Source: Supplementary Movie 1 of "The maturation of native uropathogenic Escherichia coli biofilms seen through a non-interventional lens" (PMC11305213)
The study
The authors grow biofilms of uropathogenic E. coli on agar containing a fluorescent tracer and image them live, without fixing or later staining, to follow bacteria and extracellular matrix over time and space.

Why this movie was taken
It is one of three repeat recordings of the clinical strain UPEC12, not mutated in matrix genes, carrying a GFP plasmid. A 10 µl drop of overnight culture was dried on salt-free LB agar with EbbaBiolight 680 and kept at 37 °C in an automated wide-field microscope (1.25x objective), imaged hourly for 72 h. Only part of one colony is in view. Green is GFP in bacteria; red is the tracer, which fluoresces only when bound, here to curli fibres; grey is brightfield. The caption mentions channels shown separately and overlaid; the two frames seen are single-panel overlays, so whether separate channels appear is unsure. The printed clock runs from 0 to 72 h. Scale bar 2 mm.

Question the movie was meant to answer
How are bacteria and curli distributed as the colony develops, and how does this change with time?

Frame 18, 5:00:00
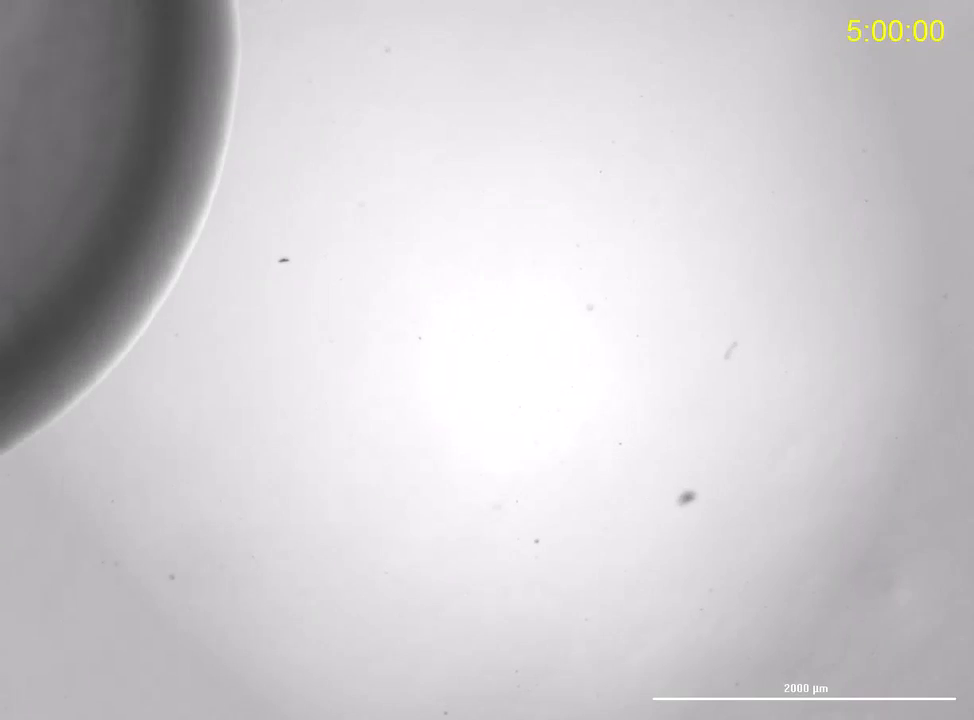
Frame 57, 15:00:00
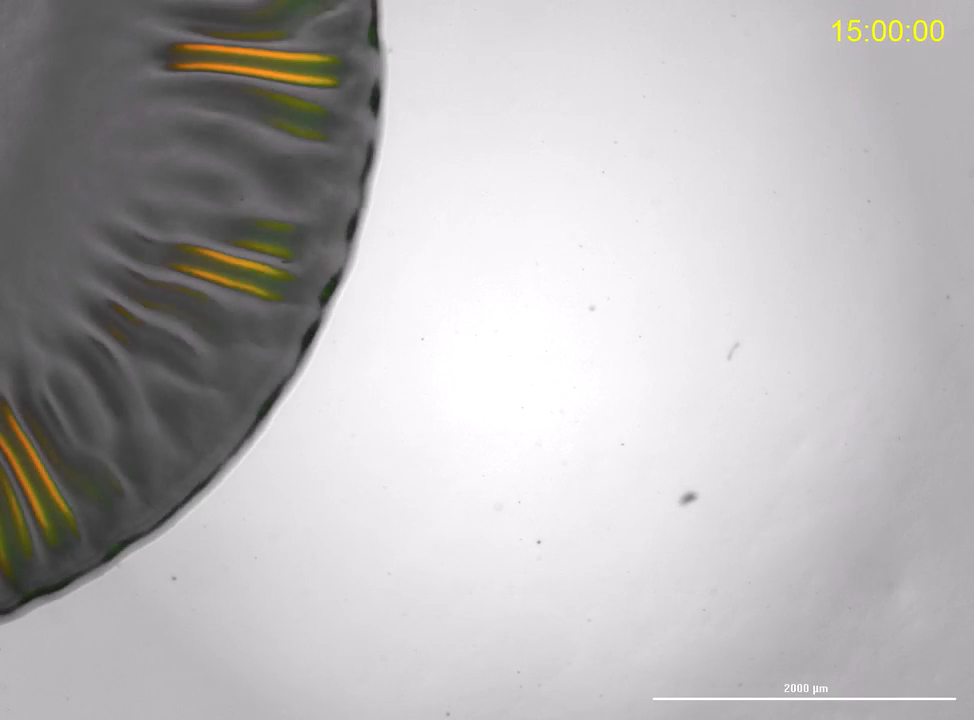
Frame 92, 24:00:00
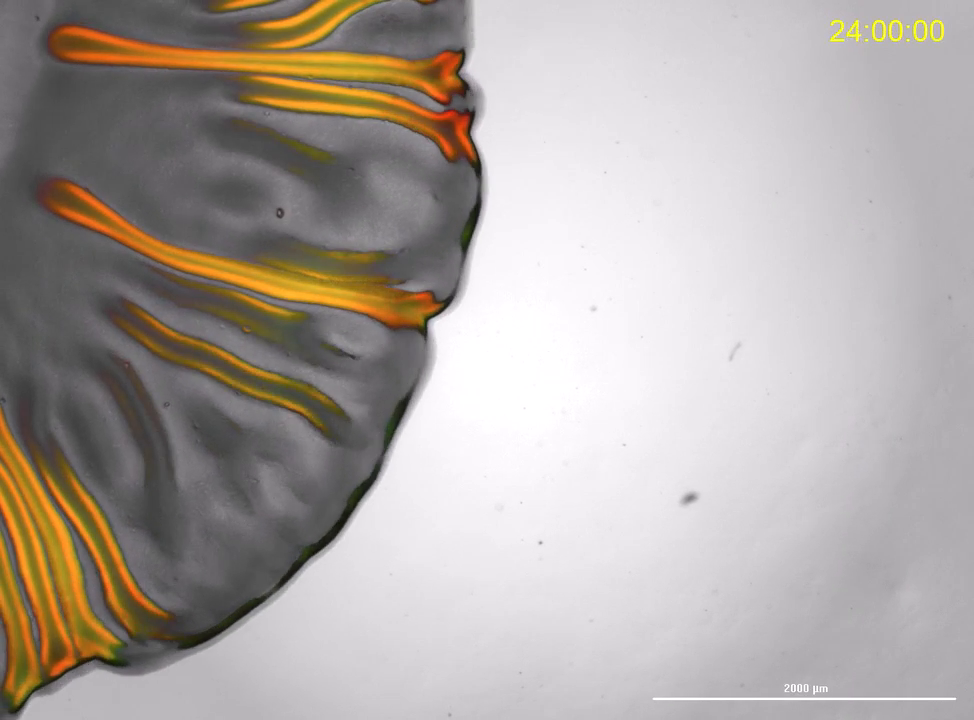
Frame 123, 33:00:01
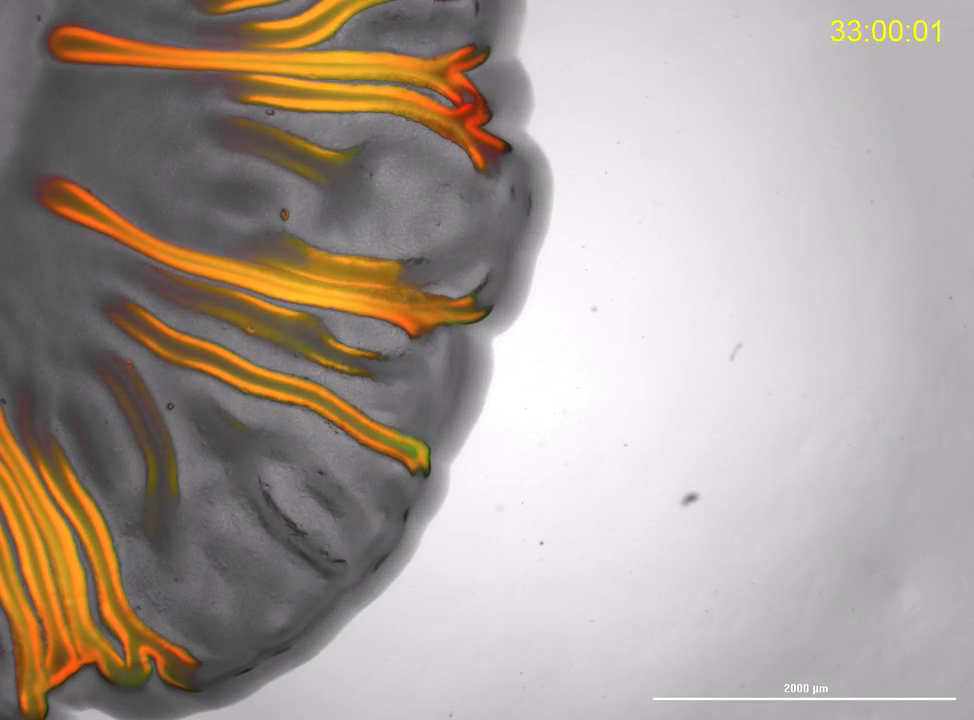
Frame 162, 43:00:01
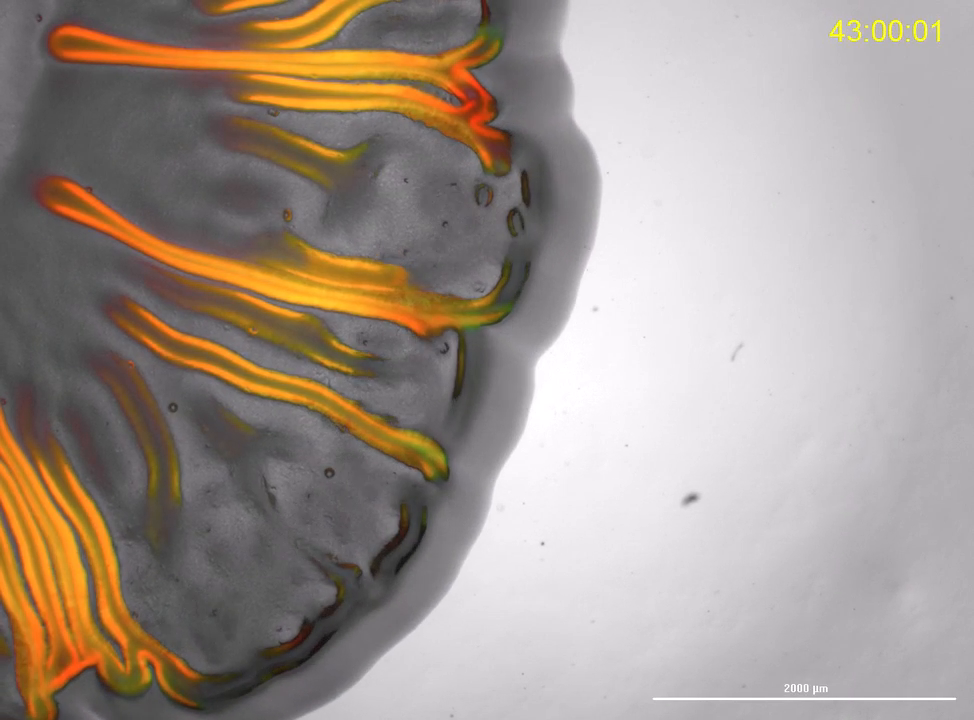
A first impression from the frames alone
A mark deep in the sheet is carried outward, so the biofilm slides over the agar well behind its edge. Seen: a small mark just above the central ridge at about 15-16 h shifts outward through 18, 20 and 22 h. It covers roughly 250-300 µm, mostly before 24 h, and then almost stops. Over the same period debris on the bare agar stays put and ridge inner tips extend the opposite way. Around 12-15 h the sheet also overruns an agar particle without visibly displacing it. Inference: in this phase spread is not driven only by a narrow marginal belt, because tissue hundreds of micrometres inside also moves, at about a third of the rim's gain. Ridge inner tips must then advance as a buckling front rather than as transported material. This extends the notes' marginal-belt idea, which came from 4-5 h, and dates a shift from sliding to pinned sheet at about 22-24 h, when the inner tips also stop. The estimates come from contact sheets, and continuity of the mark needs checking in every frame.

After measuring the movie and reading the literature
Biofilm sheet moves outward behind its edge
In three recordings of one E. coli strain, the biofilm sheet 0.4 to 1.3 mm behind the edge moves outward at roughly 10-40 per cent of the edge's speed at about 20-24 hours, then falls nearly still by 32-36 hours while the edge keeps creeping on.

First, what cannot be tested here: with one view from above and no mutant movie, I cannot tell sliding over the agar from an upper layer moving over a stationary base, nor what drives the motion.

What is seen is firm. The first reader's mark is one continuous object, found in every hourly image. It travels 279 um outward from 15 to 24 h and then almost stops, while the rim on its ray gains 764 um. Agar debris moves about 1 um per hour. A speck on the agar stays put as the rim passes over it, measured to 14 h and by eye somewhat longer.

The mark is not a special case in its own movie: 12 of 14 other deep tracks (one of them possibly the mark itself) go outward. Across movies the better count is flat-sheet windows 0.7-1.5 mm behind the rim at 20-22 h: 57 of 64, 33 of 52 and 66 of 78 move outward. Results against it are these. Compact features go outward in 5 of 7 tracks in movie 2 but only 2 of 7 in movie 3. Movie 2 shows no net motion deeper than 0.7 mm at 16-18 h. Motion about 2 mm deep occurs only in movie 1. So outward transport holds to about a millimetre in three of three movies, all of one strain.

The reader's date for a change from sliding to pinned sheet needs correcting. At 0.7-1.0 mm behind the rim, speed falls from 0.19-0.37 of rim speed at 20-22 h to 0.06-0.16 at 26-28 h and 0.05-0.08 at 36-38 h. The interior therefore slows more than the rim, gradually. A sharp outward-moving front, which I claimed earlier, is not shown.

One ridge tip runs 0.8 mm inward while nearby flat sheet in movie 1 moves outward. That fits an advancing buckle, but some inward motion near tips in movies 2 and 3 leaves local drawing-in open.

The paper reports expansion, two-way ridge extension and a shrinking centre, and mentions buckling as a possible force. Figs 3, 4 and 6 measure widths, fluorescence in boxes fixed to the agar, and end-point depth, not motion. The supplementary figures could not be opened. In B. subtilis, interior biofilm already has been measured moving outward at about a fifth of edge speed. This is a new case of that kind, with a time course of the speed profile added.

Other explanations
1. Different marks linked: rejected; smooth steps and scores. 0.01.
2. Drift, restitching, agar creep: rejected; agar specks about 1 um/h against 10-45 um/h in the sheet. 0.01.
3. Moving wrinkle pattern or refraction instead of tissue: cannot explain the compact mark, whose speed (about 35 um/h at 18-20 h) is close to the window medians (25-33 um/h), but could contribute in movie 3, where few compact features move outward. 0.05 overall.
4. Internal shear, upper layer over a stationary base: fits all measurements. 0.45.
5. Rim pulls the sheet out instead of the interior pushing: not distinguished. 0.3.
6. One sheet-wide pinning at 22-24 h (first reader): not supported. At 26-28 h tissue 0.7-1.0 mm deep still moves at 0.06-0.16 of rim speed, and the stopped radius lies farther out later.
7. Pure overall slowing that leaves the speed profile unchanged, so that a moving 'arrest front' is only a threshold effect: tested. Rejected as the whole story, because the ratio to rim speed at fixed depth falls 3- to 5-fold in 3 of 3 movies. But the profiles are smooth, so a sharp front is not shown.

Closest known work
Nearest opened: PMC9486643 (passages), B. subtilis colony biofilms. Features tracked; interior biomass moves toward the periphery at 0.87 um/min against 4.25 um/min for the edge (ratio about 0.2), in wild type and not in matrix deletion strains; at the agar face no gross outward expansion was apparent. Same: interior moves outward, slower than the edge. Different: species and rates; no speed-against-depth profile over time in the passages read. Left as new here: the E. coli case, the graded profile, and the later drop of interior speed relative to the rim.
PMC6453567 (opened in passages), V. cholerae: wrinkling, delamination, presumed sliding near blisters, rim slows when wrinkles reach it; no interior radial tracking in the passages read.
PMC8579398 (opened in passages), E. coli AR3110: spreading, buckles and friction against agar water content; footprint and buckle area only in the passages read.
PMC8605384 (opened in passages), the group's earlier Salmonella assay: outward expansion and curli, no tissue motion in the passages read.
PMC9208754 (not opened; search result), P. aeruginosa wrinkling and adhesion.
Theory of non-uniform growth with substrate friction is a lead from memory; the searches did not return it.

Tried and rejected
Withdrawn from my first version: an 'arrest front' sweeping outward at 0.1 mm/h (a threshold on smooth profiles; in movie 2 the stopped radius even ran backwards before 24 h, 4.3 to 3.9 mm), and the movie 3 feature at (204,628), which I had cited as deep but sits near the rim. Speck tracking after 14-15 h jumped to ridge edges. Ridge-edge tracks slip along the ridge and were not counted. Agar correlation after 36 h in the main movie fails because the rim enters the window; individual debris shows 1-7 px over 60 h except one spot too faint to centre. One velocity map returned nothing. Circle fits from short arcs give larger radii for movies 2 and 3, so depth behind the rim was used there instead.

